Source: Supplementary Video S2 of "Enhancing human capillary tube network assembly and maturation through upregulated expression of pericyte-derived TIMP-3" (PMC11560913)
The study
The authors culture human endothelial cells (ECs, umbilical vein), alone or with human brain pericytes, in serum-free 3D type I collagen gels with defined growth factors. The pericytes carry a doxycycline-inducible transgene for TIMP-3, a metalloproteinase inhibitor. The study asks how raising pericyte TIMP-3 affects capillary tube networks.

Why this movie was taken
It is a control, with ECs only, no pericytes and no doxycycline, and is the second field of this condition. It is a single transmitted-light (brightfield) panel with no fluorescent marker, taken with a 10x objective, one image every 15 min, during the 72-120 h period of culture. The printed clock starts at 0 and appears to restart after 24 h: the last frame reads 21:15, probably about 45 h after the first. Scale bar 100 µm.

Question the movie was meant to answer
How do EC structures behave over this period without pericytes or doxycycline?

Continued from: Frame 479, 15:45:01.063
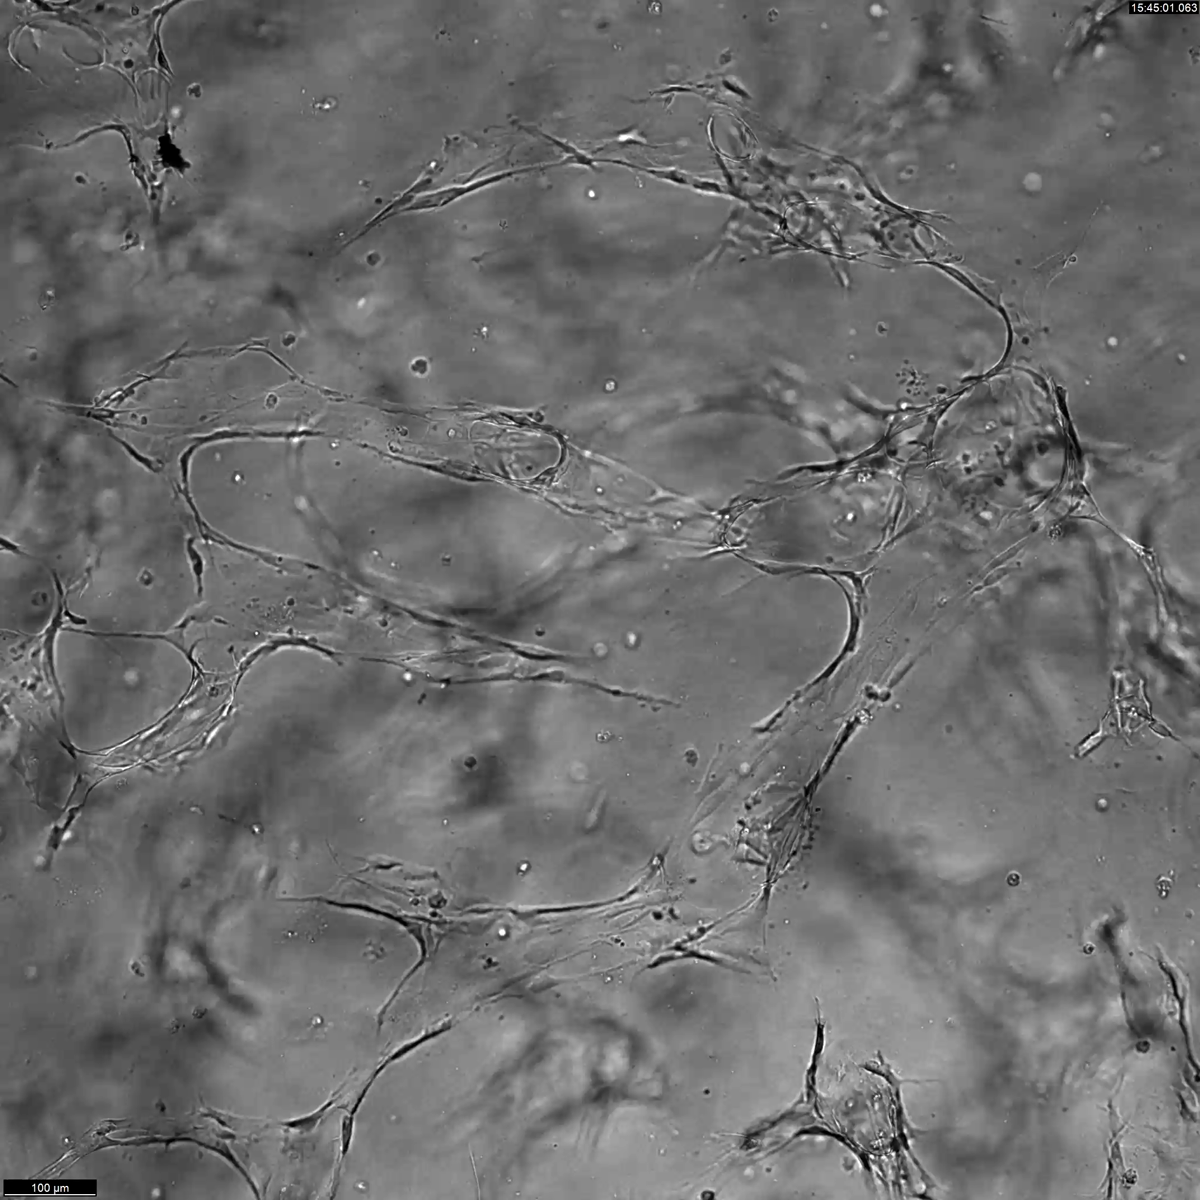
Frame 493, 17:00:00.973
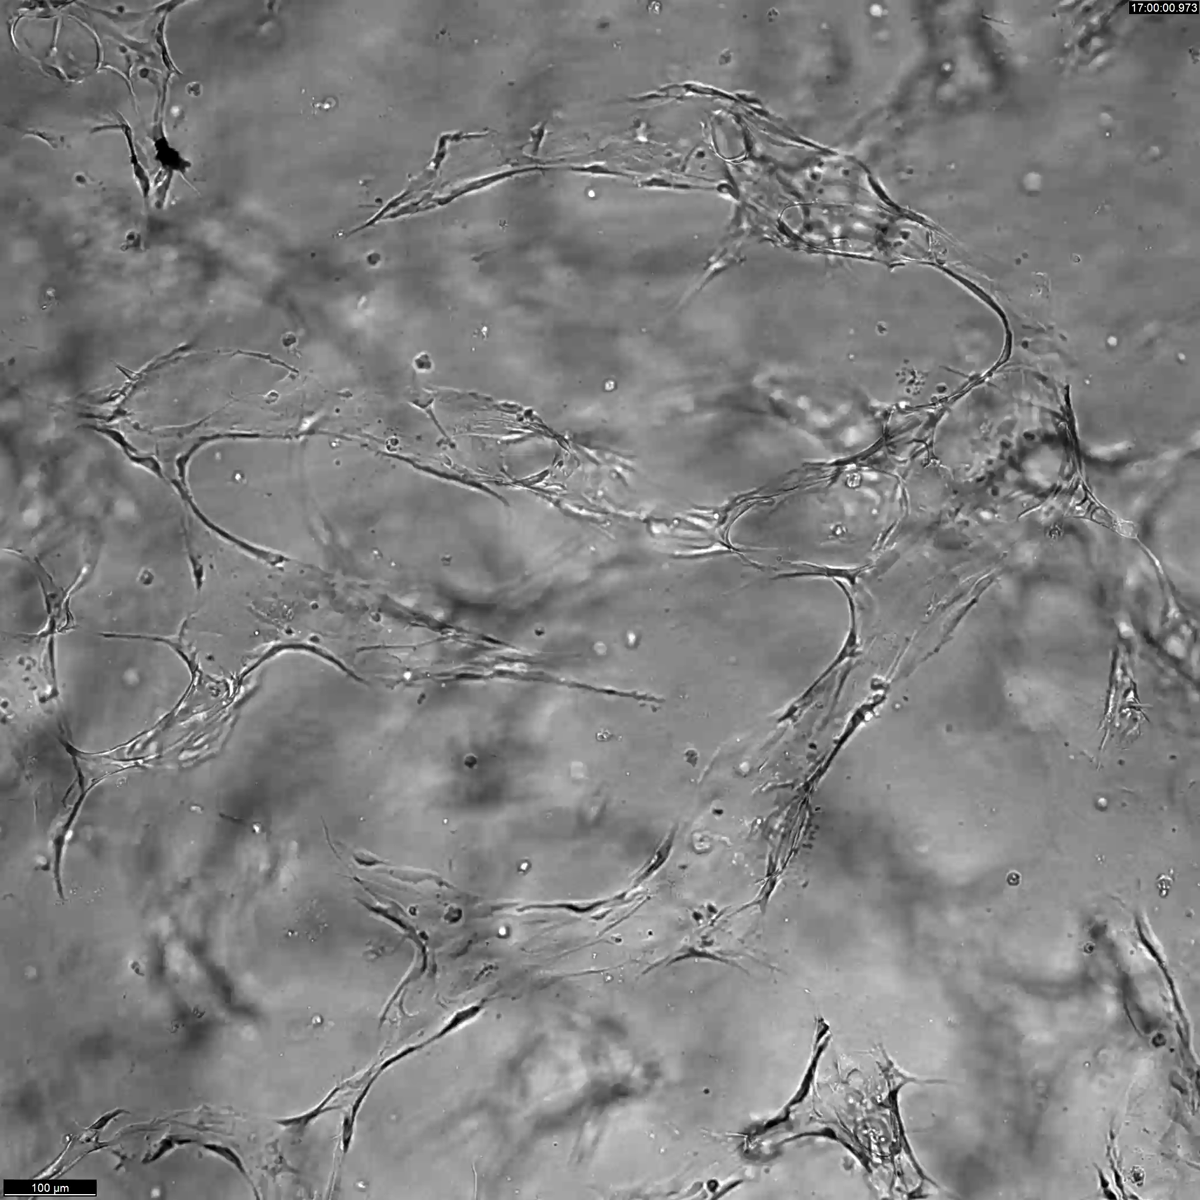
The endothelial cells switch anchors again, gaining continuous walls above while enclosures below break open. The upper-left strand rejoins the left arch, so its release at 15:45 was brief. The arch's arm now runs smoothly into the wall leading toward the left node, but its lower limb ends bluntly from about 16:30, so the link to the middle tube did not last. Actomyosin tension could be shifting from one attachment to the other.

Right of the Y-junction, the broad segment's angular outer wall rounds near 16:30, then parts, leaving a spiky remnant across a gap of roughly 50-60 µm. The facing inner wall instead thickens and lengthens upward. The Y-junction's left process withdraws by about 60 µm, mostly within 15 minutes, as expected if an adhesion let go. The ring at far left also loses its upper crossing link.

Cells above the right-hand cluster align into a long, smooth roof by about 16:30. The sharper oval by the diagonal tube's base may reflect focus rather than new lumen.

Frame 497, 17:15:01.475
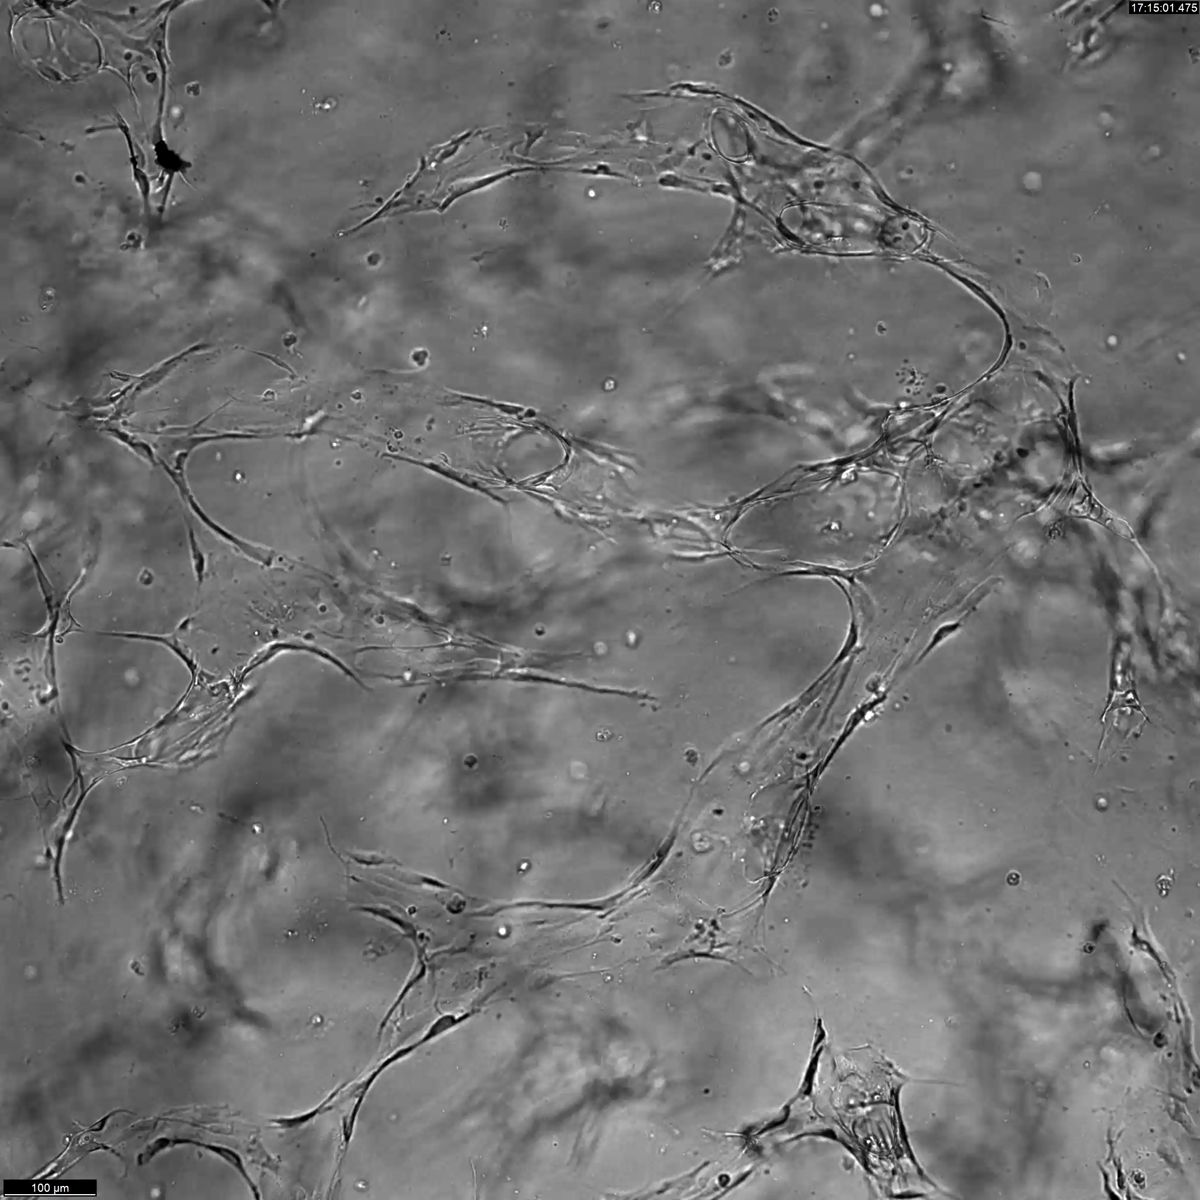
The endothelial cells complete a long inner wall on the right of the network. The wall extending up from the segment right of the Y-junction now meets the curve descending from the diagonal tube's base, where only faint traces crossed a gap of roughly 150 µm. Cells on both sides probably spread toward each other along existing matrix, with actomyosin then smoothing the line; 15 minutes is short for fresh MT1-MMP tunnelling. A broad space of roughly 100 µm separates it from the opposite wall, either a wide lumen or a flattened sheet. Focus has shifted, so the gap may have been smaller.

The left arch's arm now also runs straight to the upper-left strand, as its rounded corner thins, suggesting tension has moved to a more direct path. At far left, the ring's curved wall pulls into a spike.

A fine roof spans the lower-right tube's open apex, while the sprout below the right-hand cluster withdraws by about 50 µm, leaving a faint thread.

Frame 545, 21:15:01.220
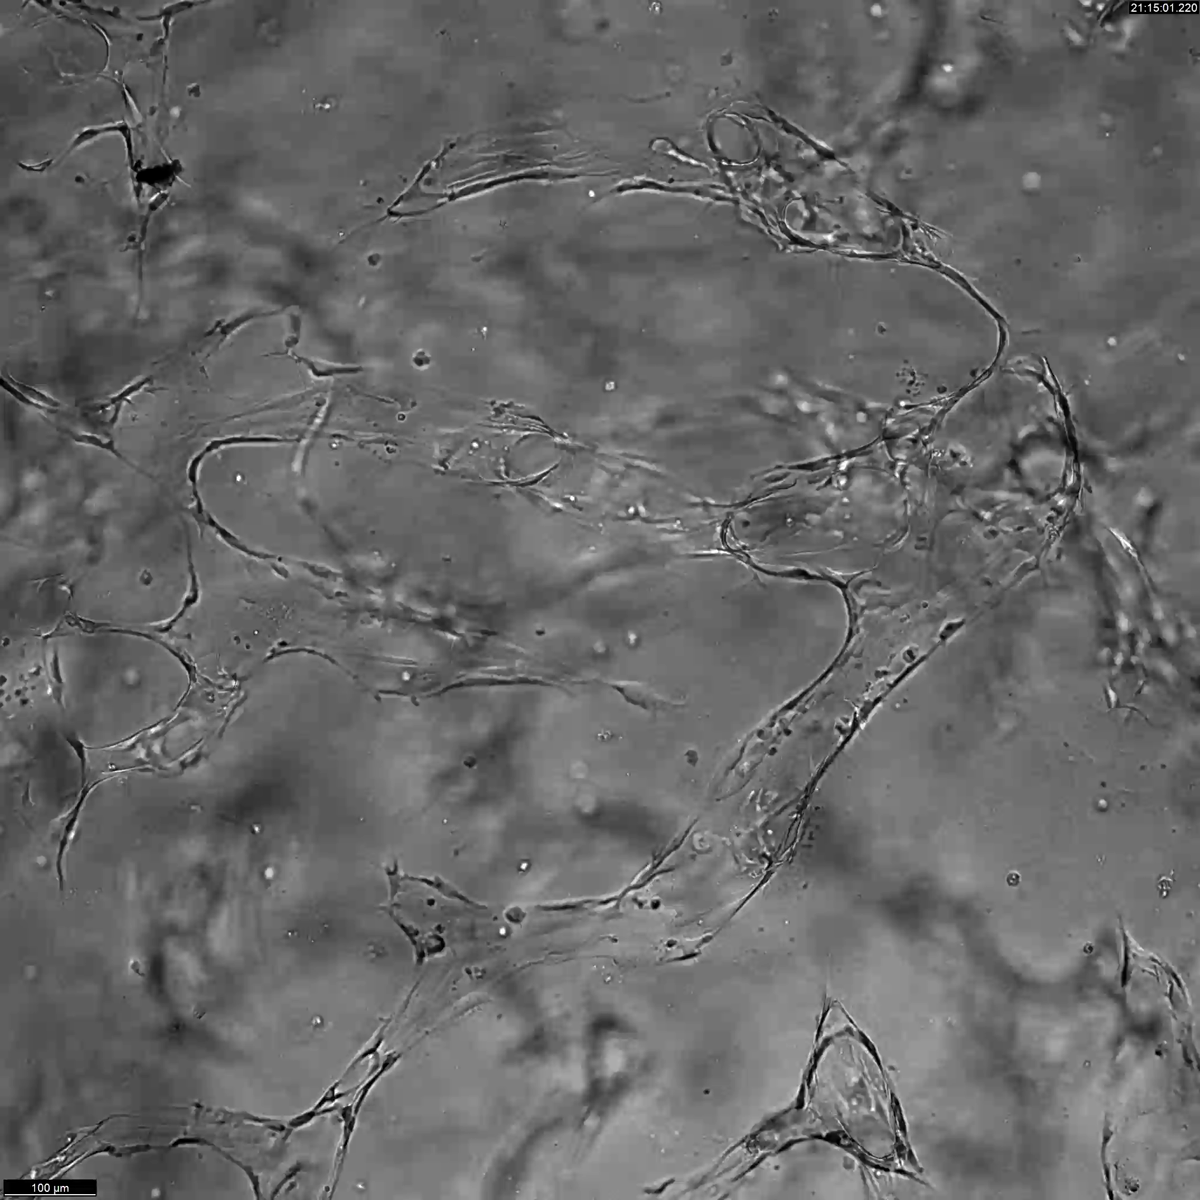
The endothelial cells end the movie still exchanging anchors, but several outlines on the right become longer and smoother. The facing outer wall straightens and lengthens at both ends, aligning with a new curve on the far side of the diagonal tube's base. This leaves a long two-walled channel, roughly 65-100 µm across, a plausible but unproven lumen, with small round bodies, possibly debris, between its walls. The inner wall stays thin around the oval beside the base, and by 21:15 a break of roughly 30 µm shows there, so even this wall has not settled, although part may have left focus.

Losses continue. The left arch's direct arm to the upper-left strand parts, and by 20:00 its corner is a smooth U, as expected when actomyosin tension loses an outer anchor. The upper arch's roof withdraws by roughly 100 µm. Meanwhile, the far-left ring regains its curved wall, the bottom arch rejoins the downward tube, and the lower-right tube closes into a sharp triangular cap, partly aided by focus.

Over these two days without pericytes, main routes often persist while individual links and widths rarely stabilise. Whether pericytes or TIMP-3 change that needs the companion movies.

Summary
Endothelial cells alone in collagen keep a branched network while continually changing its links. In similar cultures, integrins grip the matrix, MT1-MMP clears tunnels and vesicles open lumens; once a tunnel exists, cells can migrate and remodel in it without MT1-MMP [PMC9441561]. At the start, the main arches and paired-wall tubes, plausible lumens, are already present. Within two hours, tips extend and withdraw, and by 07:45 the left arch's lower limb has parted while the middle and diagonal tubes have joined. The right-hand arch snaps near 12:00 and is rebridged within two hours. The lower elbow opens from about 40 to 60-70 µm by 15:00, then its outer wall rounds and gaps by 19:15.

The printed clock then appears to restart. On the second day, the diagonal tube has faded to threads by 01:15 and parts by 04:45, while the downward tube narrows to one strand by 09:30. Cells begin rebuilding the diagonal route from about 10:15. Two walls run along its upper part by 15:00, the inner wall completes at 17:15, and by 21:15 the channel is roughly 65-100 µm wide, although the inner wall shows a small break. Rapid wall rounding suggests tension released at failed anchors, whereas neither force nor proteolysis was observed directly.

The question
Without pericytes or doxycycline, the endothelial structures persist as a network but remain unstable locally. They extend, retract, break, rejoin, widen and narrow without settling into uniform tubes or regressing completely. The area of sharp cell outlines stays nearly constant over the two days, yet only about three quarters of outlines lie in the same place after one hour, just over half after six hours and a third after a day, where chance overlap would give about a tenth. A similar-looking companion field turns over at much the same rate. The movie answers the question partly: the remodelling is clear, but lumen continuity, tube depth and fusion are not. Frames at 00:00, 09:15 and 15:00 on the first day, then 01:15, 15:30 and 21:15 on the second, show it best. In related work, endothelial tubes without pericytes widen and shorten over time [PMC9441561]. The final right-hand channel, broader than the original diagonal tube, fits that, but narrowing elsewhere prevents a claim of general widening here. One focal plane and no matched pericyte field mean this control cannot show what pericytes or TIMP-3 change.

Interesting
The right-hand arch ends roughly 60 µm inward of where it began, while granular debris beside it stays nearly fixed. Slow matrix clearance under line tension could explain this, but the arch also broke and was rebuilt on the way, so a new strand may simply have taken a shorter line. I am confident of the displacement but not the mechanism. Collagen reflection imaging with separate MT1-MMP and myosin inhibition would test it.

The diagonal route breaks, then walls return along nearly the same path as a wider channel. Cells may reuse an existing matrix tunnel; wall movement through focus is the alternative. I am moderately sure of the rebuilding, less of the reuse. Labelled collagen, laminin staining and z-stacks would help.

A lone spindle cell touches the elbow around 13:00, lets go by 16:00, touches again with a second process between 17:00 and 18:45, and later seems to merge with the tube. Recruitment may need repeated adhesion attempts. My confidence is moderate for the repeated contacts and low for final incorporation. Mosaic membrane labels with VE-cadherin imaging in 3D would distinguish joining from overlap.

